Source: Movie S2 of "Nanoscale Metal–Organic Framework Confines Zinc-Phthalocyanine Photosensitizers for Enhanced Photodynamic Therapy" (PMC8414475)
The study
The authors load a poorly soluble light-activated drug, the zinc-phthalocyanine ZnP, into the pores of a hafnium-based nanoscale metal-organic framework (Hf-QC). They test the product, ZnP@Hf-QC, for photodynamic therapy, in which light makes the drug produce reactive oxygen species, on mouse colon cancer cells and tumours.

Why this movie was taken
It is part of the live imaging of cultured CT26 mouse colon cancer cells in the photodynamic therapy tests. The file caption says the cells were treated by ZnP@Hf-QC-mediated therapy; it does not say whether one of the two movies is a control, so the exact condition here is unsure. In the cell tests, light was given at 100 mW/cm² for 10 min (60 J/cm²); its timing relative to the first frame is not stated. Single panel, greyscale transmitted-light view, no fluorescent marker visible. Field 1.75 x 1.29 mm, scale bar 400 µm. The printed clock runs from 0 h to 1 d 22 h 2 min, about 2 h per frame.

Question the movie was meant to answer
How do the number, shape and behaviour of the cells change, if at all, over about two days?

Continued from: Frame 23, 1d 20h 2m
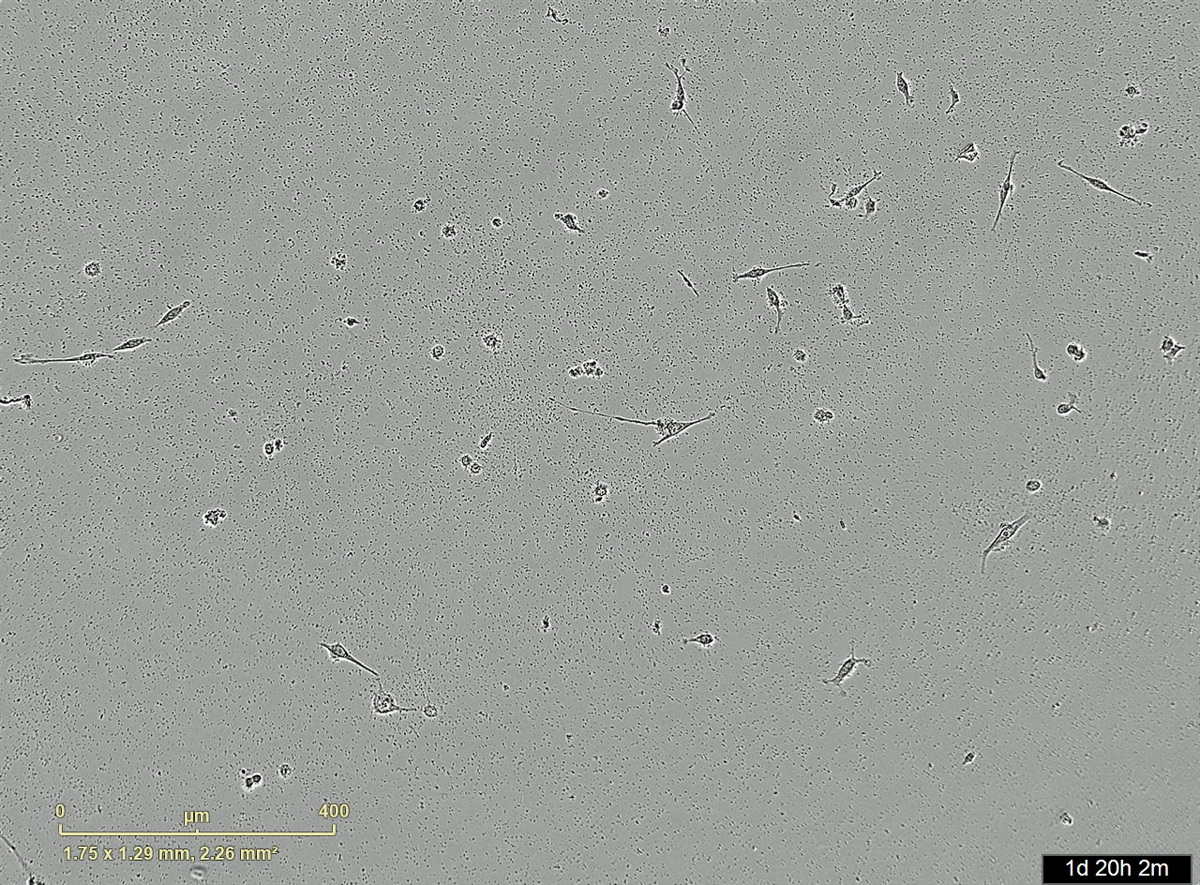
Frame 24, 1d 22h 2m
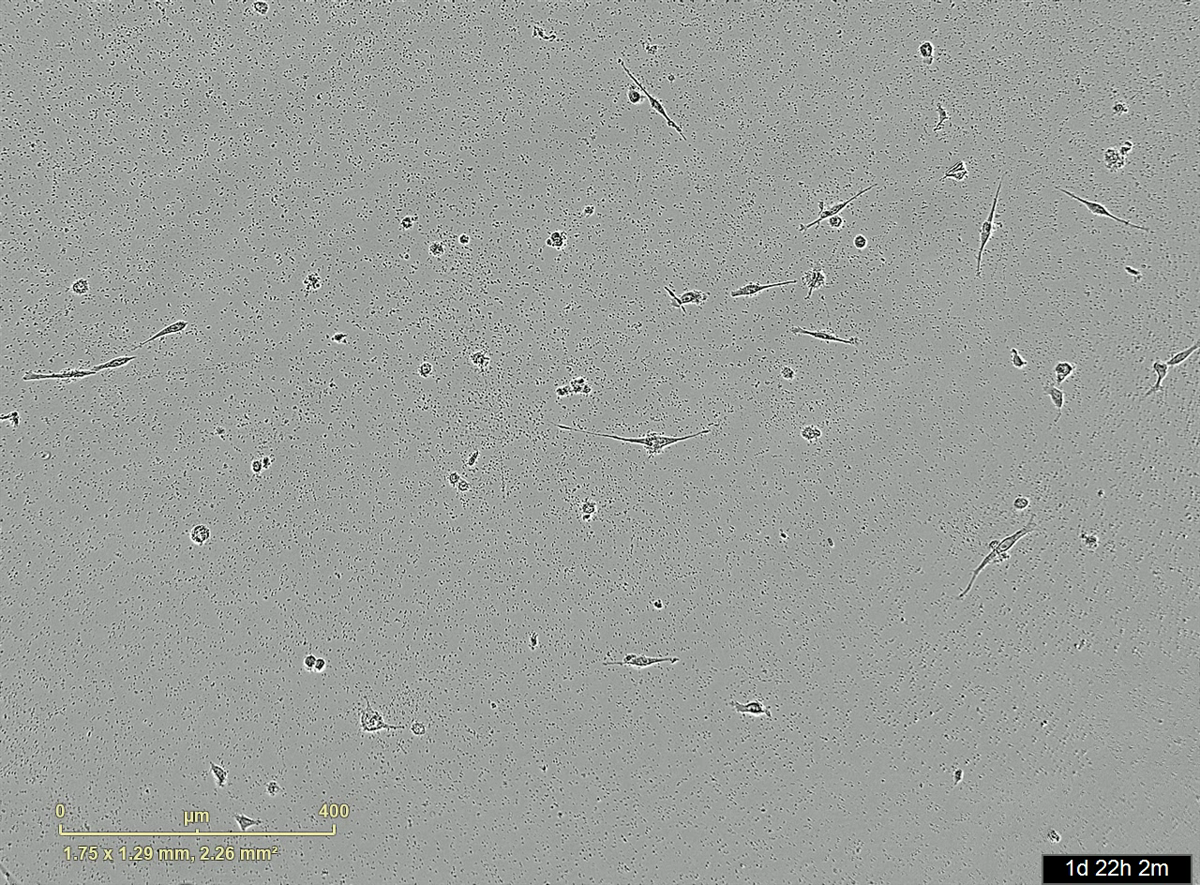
The attached CT26 survivors are still completing divisions at the end of the movie, so treatment has not sterilised this population. The bottom cell did divide: its two round bodies are now separate, pointed cells about 80 µm apart. The spindle above them has rounded into two touching spheres, probably early daughters. At the right edge, a compact lobed cell has given way to two spread cells, probably another division. The top cell is a long spindle beside a round body, possibly an unspread daughter. The central cell has withdrawn its extra arm and pulls between two opposed processes around a nearly stationary body.

Recovery is not secure everywhere. The upper central cell has lost its edges and become a lobed cluster again, suggesting a failed division or late injury. The lower-left cluster is now a swollen granular sphere, so severe blebbing followed by loss of volume control fits better than simple apoptotic fragmentation.

Over two days, a motile, dividing minority persists among largely unspread cells and remnants. In the companion movie, cells start at a similar number but grow to well over 200 and leave few inert bodies, on a nearly speck-free substrate. This movie therefore very probably shows the framework-treated cells, with growth strongly but incompletely suppressed. Neither movie states its condition, so light-activated ZnP is a likely rather than a shown cause.

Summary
CT26 survival depends on enough ATP, intact membranes, and working actin and adhesions; oxidative damage can undermine all of these. Single cells met very different fates. In the first 6 h, some cells retracted, swelled or fragmented, as expected when adhesion and volume control fail, while others spread from compact or flat shapes. By 8–10 h one far-right cell had rounded and yielded two re-spread daughters, and probable divisions followed through 46 h. One lineage probably cycled in about 12–14 h, while a far-right sister took about a day. Between divisions, attached cells crawled as spindles, gripping at both ends; two central cells each appeared to tear off a tail (by 28 and 38 h). Some rounded cells re-spread after hours, but most isolated round cells never did, although they stayed stuck to the substrate. Losses continued late: a dark round cell at the lower left clustered by 44 h and became a swollen sphere by 46 h. The movie thus shows a motile, dividing minority among inert cells and remnants.

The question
By my rough count, attached, elongated or spread cells rise from about ten at 0 h to about a dozen at 16 h and twenty or more at 46 h. Division explains at least some of this, as in the far-right pair (8–10 h) and the bottom pair (44–46 h), but re-spreading and arrival from outside contribute too. Shape cycles between spindle and sphere, while most isolated round cells stay unchanged. The companion movie gives the scale: from about 40 cells it reaches well over 200, and its cell-covered area rises about tenfold, a doubling roughly every 14 h. It also lacks the dense fine specks that cover this field from the start and become denser over the first 20 h, probably settled framework. The likeliest reading is that this movie shows treated cells and the companion a control, so therapy strongly slowed population growth without killing every cell. The conditions and light timing are not stated, so a framework effect without light cannot be excluded; with another light-activated framework, dark toxicity was minimal (PMC12355220). The 2 h interval and lack of a viability marker leave several fates unsure.

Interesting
1. Crawling cells leave pieces behind. Two central cells left slivers at old rear anchors (28 and 38 h), and the first persisted to the end of the movie. Rear adhesions probably turn over slowly; I am fairly confident of tearing, less of the cause. Image paxillin and a membrane dye every few minutes, with and without myosin or calpain inhibitors.

2. Prolonged rounding can be reversible. The bottom cell stayed round from about 12 h, re-spread by 26 h, rounded again, then spread, and probably the same cell divided by 46 h. A lobed cluster (20 h) and a blebbing sphere (34 h) that looked like dying cells also gave way to spread cells within two hours. Repair, delayed mitosis, mitotic blebbing or slippage could explain this; confidence is moderate because identity rests on position. A FUCCI reporter, a histone label and a death dye would separate them.

3. Survivors seem to fall into two classes: some cells cycle almost as fast as the companion culture while their neighbours never spread. Uneven drug uptake, antioxidant capacity or cell-cycle stage could cause this; seeding damage could too, so confidence in the cause is low. Measure ZnP fluorescence and reactive oxygen per cell, then track fates against dark and light-only controls.

